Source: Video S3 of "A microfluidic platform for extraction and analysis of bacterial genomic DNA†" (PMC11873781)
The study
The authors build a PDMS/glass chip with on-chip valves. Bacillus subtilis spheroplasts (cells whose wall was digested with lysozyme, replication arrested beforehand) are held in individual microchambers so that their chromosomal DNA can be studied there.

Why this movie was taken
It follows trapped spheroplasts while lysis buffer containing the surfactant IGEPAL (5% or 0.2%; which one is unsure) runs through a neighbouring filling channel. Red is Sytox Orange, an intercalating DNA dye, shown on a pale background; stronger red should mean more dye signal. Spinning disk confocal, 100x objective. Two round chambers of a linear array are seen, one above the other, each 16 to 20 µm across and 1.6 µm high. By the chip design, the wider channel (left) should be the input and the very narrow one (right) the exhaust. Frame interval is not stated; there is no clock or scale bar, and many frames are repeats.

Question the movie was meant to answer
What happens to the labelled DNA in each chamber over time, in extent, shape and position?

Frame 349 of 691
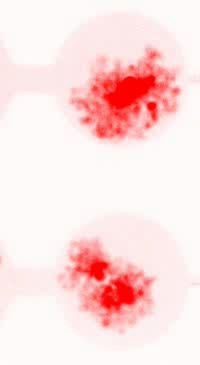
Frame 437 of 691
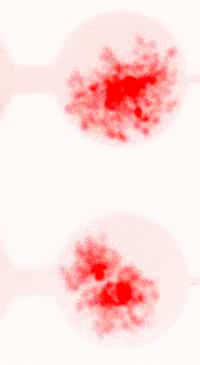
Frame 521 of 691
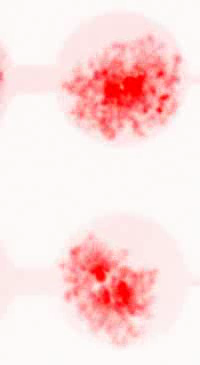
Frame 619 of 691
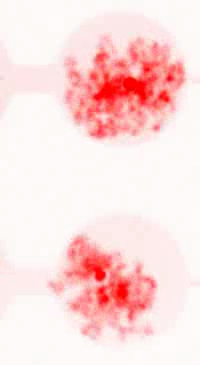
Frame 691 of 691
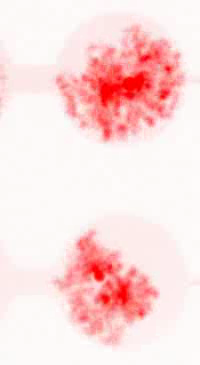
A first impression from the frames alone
A narrow crescent free of DNA persists beside the round spot although mobile loops surround it. Seen: a pale curved gap hugs the lower edge of the compact round spot and is clear at 398, 475, 491, 506, 521 and 583. It looks as pale as the chamber background or paler. Loops cross much larger distances elsewhere and fill the input-side cleft, so a thin gap lasting hundreds of frames is hard to explain by separate burst sites or coil repulsion, which the notes propose. Inference: something solid or enclosed may occupy the gap, such as an emptied membrane ghost that spans much of the 1.6 µm chamber height and keeps DNA and free dye out.

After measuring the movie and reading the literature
A thin DNA-poor seam beside a stuck spot
In one chamber where two bacteria burst, a thin DNA-poor crescent stayed for the rest of the film along the lower side of a bright DNA spot sitting where one cell had been, but it is dimmed rather than shown to be empty, and nothing in the film shows that a solid object fills it.

This is one event in one chamber; its cause could not be tested with the file. There is no membrane label, second focal plane or matching second chamber.

Two spheroplasts lay in the lower chamber, visible as dim patches until about frame 123. The first burst at about frame 125, its DNA appearing up and to the right; the second at about frame 191, as a C opening to the left. The round spot of the later film overlaps the first cell's original position, so it is probably DNA that stayed where the cell had been (inference).

The pale crescent below that spot is real. It is dimmer than the zone just outside it in 223 of 223 sampled frames from 247 on, and from 291 its signal is 0.51-0.62 of that zone. It is not a general effect of saturated edges: 268 other core-edge points have a median rebound of 0 against 51 here, although 8 of them, at a slit between two lower cores, also exceed 40. Mobile bright dots show no dip. Four other cores score lower, one of them moderately.

The stronger wording fails. The gap averages 76-91 against 19-24 in empty chamber, is never darker, and approaches empty only locally and briefly. Its signal fluctuates almost as elsewhere, and in some frames it is largely pink. Blur limits this: a truly empty strip of about 0.5-0.9 um would give the same mean dip, so an empty gap is neither shown nor excluded.

The gap began as open space between two burst sites and belongs to a longer valley between the two clouds. A test of whether it is special at the spot split. In absolute signal it was darker than the input-side stretch in only 81 of 201 frames, and than the other side in 152. Relative to the lower-lobe flank it was deeper in 180 and 169. So I favour a seam lying against a pinned spot (about 55%), with an excluding remnant as the main rival (about 27%). Against a large ghost, both vacated sites refilled and the lysis buffer contains a membrane-dissolving surfactant. The proposed darker-than-dye test cannot decide, because intact cells show no clear dark halo.

No comparable arc appears in four chambers of the two other movies, which are poor controls. In the text and figures examined the paper neither mentions nor plots it. Demixing of confined DNA is known.

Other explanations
(1) Excluding object or membrane ghost (about 27%). FOR: the spot overlaps the old cell site; the arc radius (0.9-1.2 um) is near a spheroplast radius (inference); the seam is relatively deeper at the spot. A blur model with a truly empty gap 4 px wide gives 0.59 at sigma 2; at sigma 2.5 it gives 0.72 for 4 px and 0.47 for 6 px. A real DNA edge fits sigma 2.75, an upper bound on blur. So an empty gap of about 4-6 px (0.5-0.9 um) is not excluded by mean brightness. AGAINST: never darker than the dye background; signal fluctuates there nearly as elsewhere; incomplete on the upper side; both vacated sites refilled (first 140 to 65 at frame 125, about 250 by 161; second 181 to 83 at 193, about 210 by 221), although overlap could hide a thin object; IGEPAL dissolves membranes (established knowledge). The 'darker than dye' test has no power: intact cells show no clear dark halo (about 19 around them versus 19-21 further out).
(2) Sharpening, ringing or compression (about 5%). AGAINST: saturated edges at 191-203 fall smoothly to background and mobile dots have no ring; asymmetric; persists in luma. FOR: chroma ring in the red channel; clipping exaggerates contrast.
(3) Focus or height effect (about 8%). Not testable: one plane here, though Methods say several z planes 1 um apart were taken.
(4) Other (about 5%).

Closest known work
Nearest: PMC9334635 (opened by passages): two DNA molecules in nanofluidic cavities demix, and a plasmid is excluded from the larger DNA. Same: confined DNAs in separate territories. Differs: small DNA, no cells, no pinned spot. Left as new: only that one seam between two lysed chromosomes follows a pinned spot, seen once.
PMC12618494 (passages): E. coli chromosomes released inside 2D compartments detach from the cell interior and form stable blobs. Same: in-chamber lysis, compact blobs. Differs: the loading figure shows single cells; no DNA-free arc in the passages read.
PMC10865782 (passages): phage lambda lysis leaves recognisable ghosts. Differs: walled E. coli, no surfactant, no DNA exclusion in the passages read.
PMC4834629 (not opened, search abstract only): explosive lysis shatters membranes into vesicles.
PMC11873781: source paper (read in part).

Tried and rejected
Gap darker than the dye background: not seen, and the test lacks power. Ringing or sharpening: disfavoured by mobile dots and other saturated edges. Low variability as a sign of exclusion: only slightly lower than at matched mean and not decisive. Full ring round the spot: suggested by means (rebound in 8 of 12 directions), but frame by frame the upper, left and right sectors are near chance. Permanent hole at either vacated site: both refill. Spot seam simply darker than the rest of the seam: split result, 81 of 201 frames against the left stretch, 152 of 201 against the right, but 169-190 of 201 when normalised. Repeat in s002 and s003: none.

